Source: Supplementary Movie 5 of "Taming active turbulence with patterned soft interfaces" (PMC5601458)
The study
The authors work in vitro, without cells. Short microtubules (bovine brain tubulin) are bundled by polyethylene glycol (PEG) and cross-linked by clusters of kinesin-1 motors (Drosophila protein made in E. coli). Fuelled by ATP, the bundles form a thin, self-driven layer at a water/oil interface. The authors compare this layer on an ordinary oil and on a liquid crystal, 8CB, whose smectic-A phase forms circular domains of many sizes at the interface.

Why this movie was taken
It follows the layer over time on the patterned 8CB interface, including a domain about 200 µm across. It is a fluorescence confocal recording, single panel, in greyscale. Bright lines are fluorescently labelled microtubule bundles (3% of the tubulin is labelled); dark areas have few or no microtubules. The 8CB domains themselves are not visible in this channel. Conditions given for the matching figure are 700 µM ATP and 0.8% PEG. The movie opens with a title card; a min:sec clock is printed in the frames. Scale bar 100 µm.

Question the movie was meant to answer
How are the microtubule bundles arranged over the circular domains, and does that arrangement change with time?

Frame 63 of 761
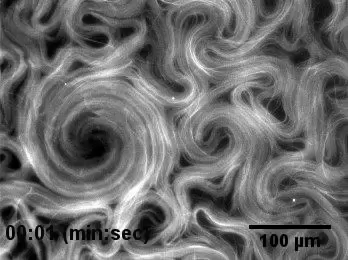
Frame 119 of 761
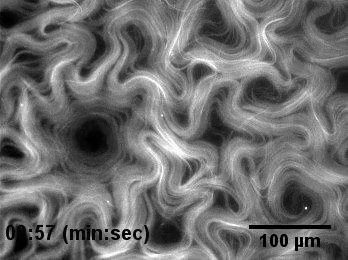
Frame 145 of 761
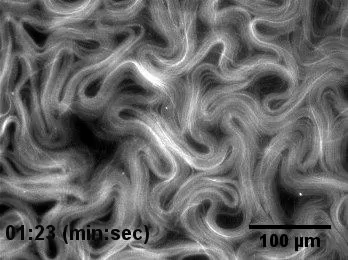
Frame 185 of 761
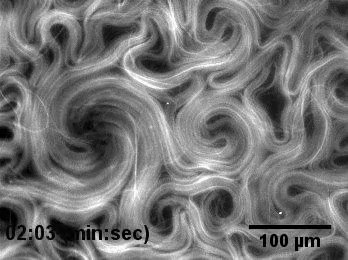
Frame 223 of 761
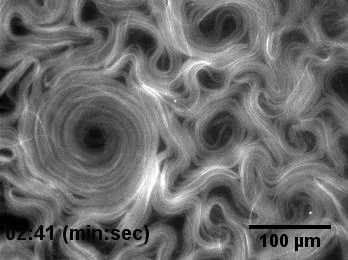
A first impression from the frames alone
Swirls of about twofold different diameter share nearly the same cycle period and hold a roughly constant lag, with slippage only late. My notes called the swirls 'out of step', but the whole movie suggests a different reading. The upper-right swirl is near its ring stage at about 2:35, 4:47, 6:57 and 9:27, close to the large swirl's ring stages. The swirl beside the right rim is an open spiral at about 0:01, 2:03, 4:03-4:13, 6:13 and 8:27-8:45, each time while the large swirl is itself spiral or rebuilding, and it is open or a void when the large one forms rings. Unequal stages can therefore hide a fixed phase difference. Only late does the relation slip: the right neighbour shows hooked arms at 10:15, loses them by 10:47 and regains them by 11:17-11:33, while the upper-right swirl is still an open spiral at 11:33 when the large one has rings. Two explanations compete. If kinesin sliding gives a uniform strain rate, the time for a ring to stretch to its buckling threshold should not depend on ring size (inference). Alternatively, neighbours could be mechanically coupled oscillators. The single 46 s wind-up of a small swirl below would then be one phase of a cycle, not proof of a shorter period.

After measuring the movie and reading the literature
Neighbouring filament swirls cycle alike but drift apart
In one film, seven filament swirls fall apart and rebuild about every two minutes, but only two do so regularly, only one of six neighbours stays close in step with the largest, and nothing shows that the swirls are coupled.

A large swirl of microtubule bundles on a 200 um liquid-crystal domain repeatedly winds into rings, buckles and rebuilds. The first reader proposed that smaller neighbours share its period and hold a constant lag, slipping only late.

What could not be tested comes first. I did not measure strain rate, ATP is not varied, and domain edges are invisible here. The cause of any shared period is therefore inference, and everything below rests on one movie of about five cycles.

I measured how strongly bundles run around each of seven swirl centres, in discs that follow the field's slow drift. Two of seven are clearly regular: the large swirl (mean 135 s, SD 7) and the upper-right one (142 s, SD 12), about 1.6-fold smaller. Of the other five, three rise only just to moderately above the off-swirl level, two do not, and their event counts depend on disc radius. Their phase-derived periods are 106-133 s.

On phase, one of six neighbours, the upper-right, stays within a total range of 0.3 cycle of the large swirl. Two more stay within half a cycle; three range over more than 0.7. The right neighbour, half of the original claim, slips from about the third cycle: at 5:07-5:15 it is folded into hairpins while the large swirl is still a full ring. Whether it runs faster is unsure, because its intensity signal gives fewer cycles, not more.

Close phase does not prove coupling. Simulated independent oscillators lock as well as the best pair (median 0.87 against 0.83), and seven-site synchrony is not significant (p 0.11). Against this, synchrony is high at the start (p 0.06), and a post hoc subset gives p 0.05, so weak coupling or a common start is not excluded.

Size independence is also unproven. The rank correlation of diameter and period is about +0.4 with seven sites (by hand). Movie 2, with domains of 24-50 um, shows shorter, noisier intervals, which could be size or preparation.

The source paper already reports periodic disruption, shows one 136 s cycle in Fig. 5, and invokes an intrinsic time scale, quoting about 25 s from a bead in another swirl. It says the scaling is unclear. Periodic renewal under hard confinement is known (PMC9637202), and shell theory ties period to size, flow and activity (PMC5121334). What remains new is the side-by-side comparison in one field.

Verdict: similar periods hold firmly for one pair and loosely for the rest; the near-constant lag holds for that pair and fails for the right neighbour; coupling is unsupported.

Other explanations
1. Coupled neighbours with a fixed lag (likelihood 0.15). For: three neighbours stay within half a cycle; high synchrony at the start (p 0.06); p 0.05 for a post hoc five-site subset; intensity locking of 0.82 between large and lower-right. Against: three of six exceed 0.7 cycle, including the touching right neighbour, and locking does not beat independent oscillators. Weak coupling is not excluded; a shared start-up would look the same. 
2. Period depends on size (likelihood 0.25). For: most smaller sites are at 106-133 s; Movie 2 is faster at 24-50 um. Against: upper-right is not faster than the large swirl; Movie 2 is a different, noisier preparation. 
3. Artefact (likelihood 0.05 for the large and upper-right rhythms; higher for the five weak sites, whose minima change with disc radius). Drift was corrected, three radii agree for those two, and off-swirl points lack the rhythm. The supposed fixed lag of the right neighbour reflects sparse stills.

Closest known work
Nearest: PMC5601458 (source, opened): same movie, periodic instability, intrinsic time scale. Left as new: only the comparison of several swirls in one field (similar periods, phases that wander). 
PMC9637202 (passages read): active nematic in hard-walled disks of 130-400 um, and a summary of Opathalage et al. 2019 (PNAS; not opened, not found in my searches) on periodic defect nucleation in circular cavities. Same: periodic renewal under confinement. Differs: hard walls; no phase between neighbours in the passages read. 
PMC5121334 (passages read): theory of one active nematic shell; period set by system size and flow velocity, 1/T linear in activity. Same: activity-paced oscillation; its size dependence would argue against size independence. Differs: no neighbours. 
PMC8263611, PMC10321743: search listing only.

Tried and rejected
Phase locking as proof of coupling: rejected, independent simulations lock as well. 
Centre intensity as a second clock: similar periods for the large swirl and five small sites (113-140 s), but 178 s for the right neighbour, opposite in sign to its order signal. 
Event counts at weak sites: they depend on disc radius. Right neighbour six minima at 0.75 of the radius against five; B2 mean interval 104, 137 or 147 s; B1 130, 130 or 173 s. 
Movie 2 as a size test: too short and noisy. 
Automatic scale-bar detection failed; length read off gridded frames, about 82 px per 100 um. 
Strain-rate velocimetry: not attempted.

